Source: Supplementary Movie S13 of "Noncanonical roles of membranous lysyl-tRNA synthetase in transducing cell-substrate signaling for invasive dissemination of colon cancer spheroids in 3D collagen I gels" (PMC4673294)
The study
The authors embed spheroids of human colon cancer cells in 3D collagen I gels and film them, to test what lysyl-tRNA synthetase (KRS) and signalling molecules such as ERK1/2 do in the behaviour of cells in the spheroid.

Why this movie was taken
It belongs to a drug-treatment set. HCT116 parental spheroids sit in collagen I (2 mg/ml) with 50 µM U0126, a MEK inhibitor that prevents ERK1/2 activation (if it is S14, 50 µM YH16899, a KRS inhibitor). The drug was mixed in at embedding; filming began about 3 h later. Single panel, grey transmitted-light-type image with no fluorescent marker. The printed clock runs from 00:00 to 001:00:00, read as day:hour:minute, so about 24 h. The frame interval is unclear: the legend says every minute for 30 min, which does not fit the clock. Scale bar 40 µm.

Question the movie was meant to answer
How do the spheroid and the cells at its edge behave over time in collagen with the inhibitor present?

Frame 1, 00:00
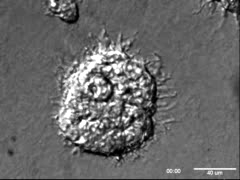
The HCT116 spheroid is a ball of colon cancer cells held together by cell–cell adhesion, about 90–100 µm across, and its outer cells now meet fibrillar collagen I. In such gels, edge cells typically bind fibres through integrins, push out actin-driven protrusions and pull with actomyosin. Invasion also requires them to loosen from their neighbours. In the authors' framework, KRS and ERK1/2 signalling help drive this switch. The movie's place in the series makes U0126 much the likelier drug; it blocks MEK, so ERK should stay inactive. The test is whether edge cells can turn matrix contact into outgrowth and dispersal.

About three hours after embedding, the edge cells are already probing the gel: thin, spiky processes, some about 20 µm long, radiate from much of the rim, while the cell bodies remain in one compact, rounded mass with no cell clearly detached. The inhibitor has therefore not abolished protrusion, although one frame cannot show whether these processes are growing, stalled or retracting. A neighbouring cluster also bears long processes, so probing is not unique to this spheroid. The round body about 20 µm wide within the mass could be a rounded cell, a vacuole or an engulfed cell; without markers, its identity and viability remain open.

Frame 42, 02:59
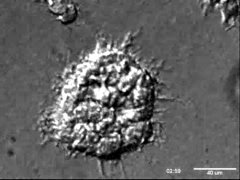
The edge cells are actively turning over their protrusions, so the inhibitor has not frozen them: within the first hour new processes grow from the lower and left margins. Two beneath the spheroid persist for the following two hours, while several on the right shorten or disappear and one there reaches roughly 30 µm. The persistent ones have probably gripped collagen through integrins, with unanchored ones withdrawing. Actin protrusion can run on Rac or Cdc42 signalling without ERK, which would fit a MEK block, though the movie cannot confirm that the block holds.

The lower-left margin pushes outward into a shaggy corner, making the ball more angular, yet its cells remain joined to the mass and none visibly escapes. Inside, the round body loses its outline between about 01:29 and 02:29, and coarser, cell-sized lobes appear. Neighbours probably rearranged or contracted around it, although a focus shift could contribute; its fate remains unknown.

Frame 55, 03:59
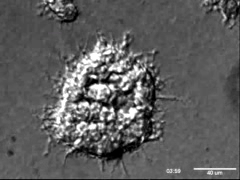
The edge cells keep testing the collagen without turning contact into invasion: protrusions are replaced around a mass that stays about the same size. The long process on the right holds its place and length through the hour, and the right-hand process beneath persists but tilts sideways while its partner shortens, as expected if some are anchored to fibres. By 03:59 new thin processes reach out from the upper-left rim and two more from the lower left, one about 15–20 µm long. The shaggy lower-left corner briefly rounds into a lobe at 03:29, then becomes spiky again with no clear net advance. A foot also extends at the lower right. The small cluster above, which had bladed processes between 00:29 and 01:59 and had drawn most of them in by 02:59, sprouts again, so its cells cycle between probing and withdrawal too.

Inside, cells shift against one another; deepening furrows set off a rounded body about 20 µm wide, probably a cell, though focus may sharpen it. No cell separates, so adhesion still outweighs traction. The untreated companion spheroid has not visibly released a cell by this clock time either, so the hold cannot yet be credited to the drug.

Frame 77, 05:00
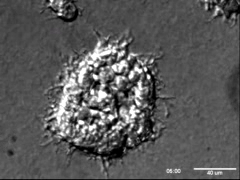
The edge cells keep replacing protrusions without advancing, and anchorage now looks more temporary than I suggested. Beneath the spheroid, the right-hand process I took as probably anchored is gone by 04:30, while its shortened partner regrows to about 15–20 µm by 05:00. The long process on the right keeps its position but loses roughly a third of its visible length. New or longer processes reach from the left and upper rims, while the lower-right foot and lower-left spikes partly withdraw. Probably the cells grip collagen, pull briefly and release, with adhesions too weak or short-lived to draw a cell body outward.

Rearrangement is clearer inside: the furrows around the 20 µm body fill in as several rounded, cell-sized lobes appear above it, and new clefts open lower down. Cells are probably sliding and contracting against one another, although a focus change could reveal different layers. The mass stays about the same size and no cell detaches, so its cells remain mobile yet cohesive.

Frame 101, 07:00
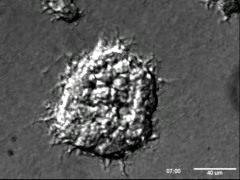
The edge cells still turn contact with collagen into temporary grip rather than escape: protrusions are replaced while the mass keeps its size. The long process on the right is gone by 05:30, and a different, fainter one reaches out higher on that side by 07:00. Beneath the spheroid, two processes extend about 20 µm at 05:30; the left one shortens while the right one lasts to 07:00, probably better anchored. A blunt lobe about 10 µm wide bulges from the lower right at 06:00, then shrinks to a small foot. It may be a pressure-driven bleb or a broad actin protrusion. By 07:00 a process about 25 µm long extends from the lower left. A faint line off the upper-left rim could be another process or a pulled fibre.

Inside, a diagonal cleft opens at 06:00 and largely closes by 07:00, consistent with neighbours separating and re-joining, though focus may contribute. The small cluster above also reshapes, its rounded end becoming tapered and spiky. Cells remain motile, but none visibly leaves the spheroid.

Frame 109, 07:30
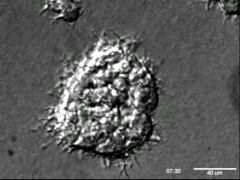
The outer cells on the right keep standing out as two groups, each roughly 30–40 µm along the margin, and the notch between them is slightly deeper than half an hour before, about 5 µm against 4 µm. A notch of similar depth has shown at this level, on and off, since 00:00, so it is probably a long-standing border between cell groups rather than a new contraction. Actomyosin tension or looser contacts there could deepen it a little. Both groups stay joined to the mass, whose outline does not clearly enlarge, so this is neither budding nor invasion.

Grip on the collagen remains selective. The long lower-left process largely withdraws and the right-hand one shrinks to a stub, while the right-hand process beneath holds its length and gains side branches, strengthening the case that it is anchored. New thin processes arise at the top and beside it. The faint line off the upper-left rim has gone, so its nature stays unresolved.

Inside, a rounded body about 12 µm wide and the central cleft persist while surrounding cells rearrange, arguing against a focus shift as the whole explanation.

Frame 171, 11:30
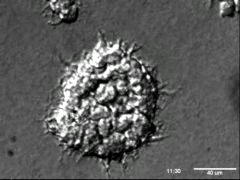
The outer cells on the right lose the border between their two groups: the notch is deepest at 08:00, roughly 7 µm, and by 08:30 that margin is nearly straight. Cells there probably tightened their contacts or relaxed, and neither group budded. The rim keeps probing without advancing. A process about 25 µm long at the upper right at 08:00 is largely withdrawn within half an hour, and a knob-tipped one at the lower right at 09:30 is gone by 10:00. The right-hand process beneath keeps its position through 11:30, only slightly shorter, so a grip can last for hours without a cell following it out.

Inside, a diagonal cleft widens from 08:30 and persists to 11:30, now beside a rounded cell-like body about 19 µm wide. Lower down, cells become distinct rounded lobes between 10:30 and 11:30, probably through higher cortical tension or looser contacts, though focus may contribute. From 10:30 the outer cluster at the upper right loses its spikes and shows a smooth, rounded cell; mitosis, detachment and injury all remain possible.

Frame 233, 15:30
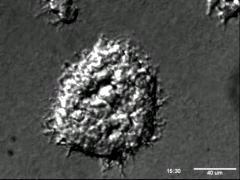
The edge cells go on gripping and releasing the collagen for another four hours without any visible escape, and the mass keeps its width. The long processes on the right and lower right withdraw by 12:00. A thin one of roughly 30 µm at the upper right at 13:30 is gone by 14:00, and by 15:30 most are short spikes. Beneath the spheroid, a tuft is present throughout while its branches change, probably because cells there repeatedly re-engage favourable fibres.

Inside, the diagonal cleft persists, so it is probably a lasting gap or fold between cells. The body beside it becomes elongated and then more compact, as a cell squeezed or contracting would. The lower lobes lose their outlines, one rounded cell stands out only around 13:30–14:00, and another cleft opens there by 15:30; rearrangement continues, though focus may contribute.

In the upper-right cluster, the smooth cell's region becomes spiky again by 13:30 and spreads further. This favours reversible rounding, possibly mitotic, over lethal injury, although no division is resolved.

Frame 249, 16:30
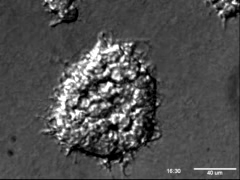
The edge cells are changing how they protrude in places, swapping spikes for rounded, thin-edged lobes. Most of the right-hand spikes shorten by 16:30, while lobes roughly 8–12 µm wide appear at the lower right and at both upper corners of the spheroid. They could be blebs, where cortical contraction drives fluid pressure against a locally weak membrane attachment, or thin actin-rich sheets; their outline alone cannot decide. None carries a visible cell body outward.

Grip elsewhere stays brief: a process at the lower left lengthens to about 20 µm at 16:00, then mostly withdraws, while the tuft beneath persists and one branch curves into a hook. The small cluster above replaces several fine spikes with one thicker process.

Inside, the diagonal cleft narrows but remains, and the bright, smooth body beside it becomes more irregular as several cell-sized lobes emerge around it. Cells are probably moving into or reshaping around that gap, though focus may contribute. The mass stays cohesive and similar in size.

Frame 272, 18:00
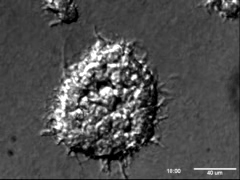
The edge cells mostly return to spiky probing. The rounded lobes at both upper corners give way to thin processes by 17:00, and the lower-right lobe becomes a small spiky foot. The change is not final: by 18:00 a thin-edged lobe about 10–12 µm across stands at the upper right again, so cells at that corner switch repeatedly between spikes and lobes. On the right, one process about 20 µm long appears by 17:30, and by 18:00 a whole row reaches out. Neighbouring cells there probably renew actin protrusion together, still under the inhibitor.

Beneath the spheroid, the hooked branch straightens and lengthens, as if pulled taut or growing along a fibre, while a long process to its left appears at 17:30 and largely withdraws by 18:00. By 18:00 a very thin line about 35 µm long runs from the upper-left rim toward the small cluster; it could be a process or a tensed collagen fibre.

Inside, the body beside the diagonal cleft becomes smoother and more compact as the gap above it deepens, suggesting cortical contraction or looser contacts, though focus may contribute. No cell body visibly leaves.

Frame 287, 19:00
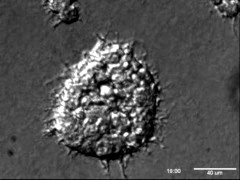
The edge cells withdraw the row of probes on the right, most of which are short spikes by 18:30, and none pulls a cell out. The very thin line off the upper-left rim is also gone by then. That fits a retracting process, though a relaxing fibre is possible; by 19:00 a different process about 20 µm long reaches out nearby. Beneath the spheroid, the two main processes keep their positions through the hour, so collagen grip there probably outlasts grip elsewhere. The thin-edged lobe at the upper right stays for the whole hour, though fainter by 19:00, so it is steadier than most spikes. The neighbouring clusters also keep probing.

Inside, the body beside the cleft becomes a smooth oval at 18:30, then smaller and more angular as the gap above it narrows and a new cleft opens below. A rounded, cell-like body about 15 µm wide lower down, outlined throughout, stands out most at 18:30. Cells are probably squeezing past and contracting against one another, although focus may contribute; the spheroid remains cohesive.

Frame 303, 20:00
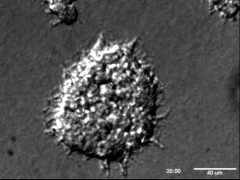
The edge cells at the top of the spheroid now pull or push the rim into broader points. A single thin process about 10 µm long stands on the upper-left peak at 19:30. By 20:00 it has shortened, and a second tapered, broad-based point about 12 µm long has formed at the upper right, where the thin-edged lobe had been. Traction on gripped collagen or a broad actin protrusion could draw out such shapes, but neither point separates from the mass.

Elsewhere the grip turns over as before. The upper-left process is gone by 19:30, a lower-right one thickens, and the two beneath the spheroid persist into a second hour, supporting longer anchorage there.

Inside, the gap above the bright body widens at 19:30 beside a rounded lobe about 19 µm wide, then partly narrows, while the cleft below closes. By 20:00 the lobes give way to finer texture across the mass, so a focus shift probably adds to real rearrangement. The spheroid stays cohesive.

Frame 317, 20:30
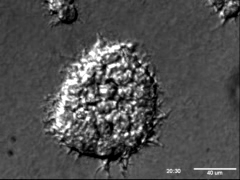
The edge cells at the top let go of the collagen or stop pushing. The broad upper-right point has withdrawn, leaving a rounded rim, and the upper-left peak has narrowed to a small base with a thin tip. Both points were therefore brief shape changes, not the start of invasion. Beneath the spheroid the two processes keep their positions, and the left one gains a side branch about 10 µm long, probably testing another fibre from an existing anchor. The right-hand process also stays but becomes more forked.

Inside, cell-sized lobes and clefts replace the finer texture of 20:00. A curved gap now borders the bright body, and another opens below and to its left. Neighbours may be contracting or loosening their contacts, but such a widespread change within 30 minutes probably includes a focus shift. A granular body about 9 µm wide is at its sharpest; it has been visible at the same place since about 19:00, so it is a lasting object, perhaps a dying cell or fragment held among its neighbours, though this is unproven.

A cell in the small cluster above looks rounder, while the upper-right cluster extends a process. The spheroid remains cohesive.

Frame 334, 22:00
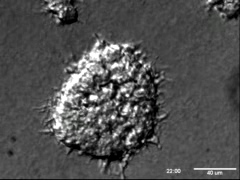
The edge cells still trade one grip on the collagen for another without following any of them out. A thin upper-left process present at 21:00 is gone by 21:30, while probing strengthens on the right, with a tuft at the upper right by 22:00. The shaggy lower-left margin gives way to a few straight processes, roughly 10–15 µm long, probably aligned along fibres or under tension. Beneath the spheroid, the right-hand process straightens and remains about 20 µm long, whereas its left partner becomes shorter and broader, so anchorage there is unequal.

Inside, the bright body swells into a rounded, cell-like shape about 18 µm wide at 21:00, then becomes small and irregular as the curved gap around it closes by 21:30. A longer cleft lies above it by 22:00. Cells are probably reshaping around shifting contacts, although the finer texture below suggests focus also changed. The granular body persists to 21:30 and is barely traceable at 22:00, when the focus change alone could hide it.

The rounder cell in the small cluster above becomes angular and spiky again, favouring reversible rounding over death.

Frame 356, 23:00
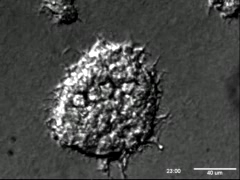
The outer cells at the lower-left margin stop gripping with straight processes and round up instead. The processes shorten by 22:30, and by 23:00 small rounded lobes, some about 8 µm wide, stand there; they could be blebs pushed out by cortical contraction, blunt cell fronts, or dying cells or fragments. Elsewhere probing continues: a process about 25 µm long at the top right at 22:30 is mostly gone by 23:00, while the lower-right foot narrows into a thin, knob-tipped process, as if still held at its tip. Beneath the spheroid, the left partner sends out a thin branch again beside the persistent right one, so the unequal anchorage I described was temporary.

Inside, the long cleft gives way to a row of cell-like bodies about 10–13 µm wide, which become more sharply separated by 23:00. Raised cortical tension or looser contacts could do this, although focus probably contributes. The small granular body is outlined again at its old place, so it had only faded from view. All stay within the mass, which remains cohesive and similar in size.

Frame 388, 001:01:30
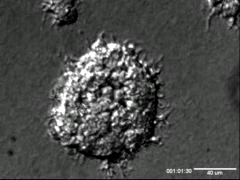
The edge cells are still probing and letting go of the collagen past 24 hours, and even their most durable grip is now weakening. Beneath the spheroid, the paired processes stay straight, about 18 µm long, through 001:00:30. They then lose their straightness and become short, frayed tufts by 001:01:30, as if tension or anchorage had been lost, and no cell body has followed them out. Left-hand processes about 15–20 µm long appear by 001:00:00 and are gone by 001:01:00, leaving a blunter rim, while the lower-right foot shortens. At the lower left, one rounded lobe remains at 23:30, the corner is spiky at 001:00:30, and a rounded lobe is back by 001:01:30. This turnover argues against a dying cell fixed there. Meanwhile the upper-right cluster grows a process about 15 µm long.

Inside, the row of cell-like bodies gives way to a long cleft by 23:30. It narrows, and two rounded lobes stand below its remnant at the end. Cells probably keep exchanging contacts, although focus may contribute. The mass remains cohesive and similar in size. The untreated companion spheroid has released several cells by this clock time, so the contrast fits a block on dispersal, though it rests on one spheroid each.

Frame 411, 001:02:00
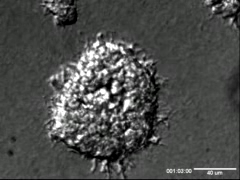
The edge cells at the upper left now spread outward in the broadest protrusion this margin has produced. A rounded shoulder there at 001:02:00 becomes, by 001:03:00, a thin, ribbed fan about 25 µm across that reaches roughly 15 µm beyond the mass. It is probably a branched-actin sheet stiffened by bundles or spread between gripped collagen fibres, although part of a cell body could be moving out. It stays attached, so this is not yet escape.

Beneath the spheroid, the frayed tufts give way to several straighter processes, the longest about 17 µm, so the weakening of grip I described was temporary. The lower-right foot lengthens at 001:02:00, then shortens, a top process shrinks to a knob by 001:03:00, and the upper-right cluster's long process is gone by then.

Inside, the two rounded lobes are replaced by bright, compact bodies around an angular cleft. Cells are probably contracting and exchanging contacts, although focus may contribute.

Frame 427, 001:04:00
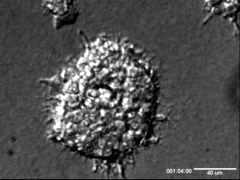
The edge cells at the upper left narrow their broad fan into a pointed process instead of following it out. By 001:03:30 the ribbed sheet is a tapered wedge, and by 001:04:00 a spike about 20 µm long whose tip has advanced roughly 8 µm beyond the fan's former edge. The sides probably withdrew while the tip stayed attached to collagen and kept extending or was held taut along a fibre. This weakens my suggestion that a cell body was moving out.

Probing also strengthens nearby: a new process about 17 µm long stands at the upper-left top by 001:04:00, with a row of fine spikes on the left margin. Beneath the spheroid, the left process shortens while the right one persists. The upper-right cluster extends a process of about 15 µm by 001:03:30.

Inside, the angular cleft becomes a narrower arc above the bright bodies, and an oval, cell-like body lower right is lost by 001:04:00. Cells are probably closing gaps, although focus may contribute. None escapes.

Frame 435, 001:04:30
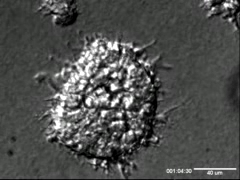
The edge cells shift their strongest probing from the left side to the right, while the upper-left spike collapses. Its tapered base is gone, leaving a knob about 10 µm wide just beyond the former tip, with a faint strand leading back toward the rim. The base probably withdrew while the tip stayed stuck to collagen and swelled. A shed fragment is possible, but the knob is too small to call an escaped cell. The upper-left top process has also largely withdrawn.

On the right, cells extend a process of about 30 µm, partly hinted at before, and shorter ones above it, up to 20 µm long. Beneath the spheroid, the right process persists while its neighbours become short tufts. The cluster above rounds its pointed end, and the upper-right cluster loses its long process.

Inside, the compact bright bodies give way to several lobes above a new horizontal cleft. Cells are probably re-sorting contacts, although focus may contribute. The mass stays cohesive.

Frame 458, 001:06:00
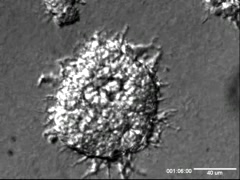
The edge cells at the upper right now spread a broad sheet into the collagen, much as the upper-left cells did earlier. The separate processes there shorten by 001:05:00. By 001:05:30 a thin triangular sheet spans the area, and by 001:06:00 it is about 25–30 µm across with concave edges between pointed tips. Its tips are probably anchored to fibres, with actin-rich membrane under tension between them; it remains joined to the mass.

At the upper left, a strand links the knob to the rim from 001:05:00 onward, making the shed fragment I raised less likely. The 30 µm right-hand process shortens and is replaced by branched ones, while longer, forked processes multiply beneath the spheroid and one stands at the top. At the lower left, a rounded lobe about 9 µm wide, visible at that corner since about 001:02:30, becomes smoother. Blebs retract over 1–2 minutes (PMC4632591), so a single bleb is unlikely; a blunt cell front, a rounded cell or a dying one fits better.

Inside, the horizontal cleft lasts through 001:05:30, then disappears as a curved gap surrounds the bright bodies. Cells probably re-form contacts, although the finer texture below suggests a focus shift too. None escapes.

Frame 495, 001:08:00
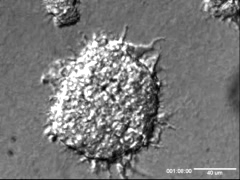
The edge cells almost stop remodelling after 001:06:30. Before that, the upper-right sheet draws its upper tip out into a curved process, lumpy, thin material begins to fill the gap between the upper-left knob, its strand and the rim, and the forked processes on the right and beneath mostly shorten. From then on the sheet, the knob, the top process and the lower-left lobe keep nearly the same outline; successive half-hour images correlate at 0.82–0.87, against about 0.69 through most of the movie. The untreated and YH16899 companion movies become still at the same clock times, soon after all three brighten, so a shared cause, such as cooling or shorter true intervals, is likelier than the drug.

This limits what persistence means here. The sheet's concave edges still fit membrane held between anchored tips, but its survival cannot be read as stronger anchorage. At the upper left, cells probably spread membrane along the old strand, so the knob was an attached tip rather than a fragment.

Inside, the bright bodies and curved gap give way to finer texture with a small dark gap remaining. Cells may be closing contacts, although focus probably contributes. No cell leaves.

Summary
The HCT116 spheroid works as a cohesive ball of cells whose edge cells probe collagen, probably through integrins and actin, while cell–cell adhesion holds them back. Thin processes already radiate from the rim at 00:00 and are replaced throughout, many within 30–60 minutes. Those beneath the spheroid last longer, probably through firmer anchorage. The right margin shows two cell groups with a notch between them from the start; the notch is deepest at 08:00 and gone by 08:30, probably as contacts or tension change. Inside, lobes and clefts form and close as cells apparently rearrange, although focus contributes.

After about 25 h, some edge cells build broader structures. A fan about 25 µm across spreads at the upper left by 001:03:00, narrows to a spike, and is followed by lumpy material there from about 001:06:30. An upper-right sheet forms by 001:05:30. After 001:06:30 almost everything stops changing. The untreated and YH16899 companion movies slow at the same clock times, so a shared condition or shorter true intervals is likelier than the drug. No cell visibly detaches. The mass widens slowly from about 91 µm to 100 µm by 001:05:30, through growth or flattening; a further 5 µm appears by 001:07:00, with the brightening and finer texture, so focus may explain that part.

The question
With the inhibitor present, the spheroid stays cohesive while its edge cells keep extending and withdrawing protrusions, with no visible dispersal over 32 h. The frames at 00:00, 07:30 and 19:00 show spiky probing around an intact mass; 001:03:00 and 001:08:00 show broader protrusions still joined to it. The movie's place in the series points to U0126 (S13). In the untreated companion movie, pointed cells leave the rim and several are clear of the mass by about 16:30; in the YH16899 companion none visibly leaves. The contrast supports the idea that MEK–ERK activity helps cells leave rather than probe. In glioblastoma spheroids too, a MEK inhibitor slowed dispersal (PMC5303286). Limits remain: one spheroid per condition, an untreated one that is larger and more irregular, one focal plane and no ERK readout.

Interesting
1. Broad sheets appear mainly after about 25 h. In other carcinoma cells, MEK inhibition raised Rac activity and favoured lamellipodia over actin spikes (PMC4854413), so the sheets could reflect the drug's action. The long spiky phase before them fits that less well, and fading inhibition or collagen remodelling could also act. I am confident of the shape change in this spheroid, but not of its cause. Refreshing the drug, measuring phospho-ERK and Rac over time, and imaging F-actin with collagen reflection would separate these.

2. Cells beneath the spheroid repeatedly re-form processes at nearby sites, some lasting hours, without a body following. Local fibres may favour adhesion while traction or matrix softening is insufficient. Confidence is moderate for recurrence, low for mechanism. Paxillin imaging, fibre tracking and blocking β1 integrin would test it.

3. A central cleft beside a rounded or bright body persists from about 08:30 to 20:30, and dark gaps keep returning at nearly the same place, one still visible at 001:08:00. It could be a fold, a forming lumen or a space around a dying or dividing cell. Confidence is low because focus shifts. Confocal stacks with membrane, E-cadherin, apical-polarity, histone and caspase markers would distinguish these.

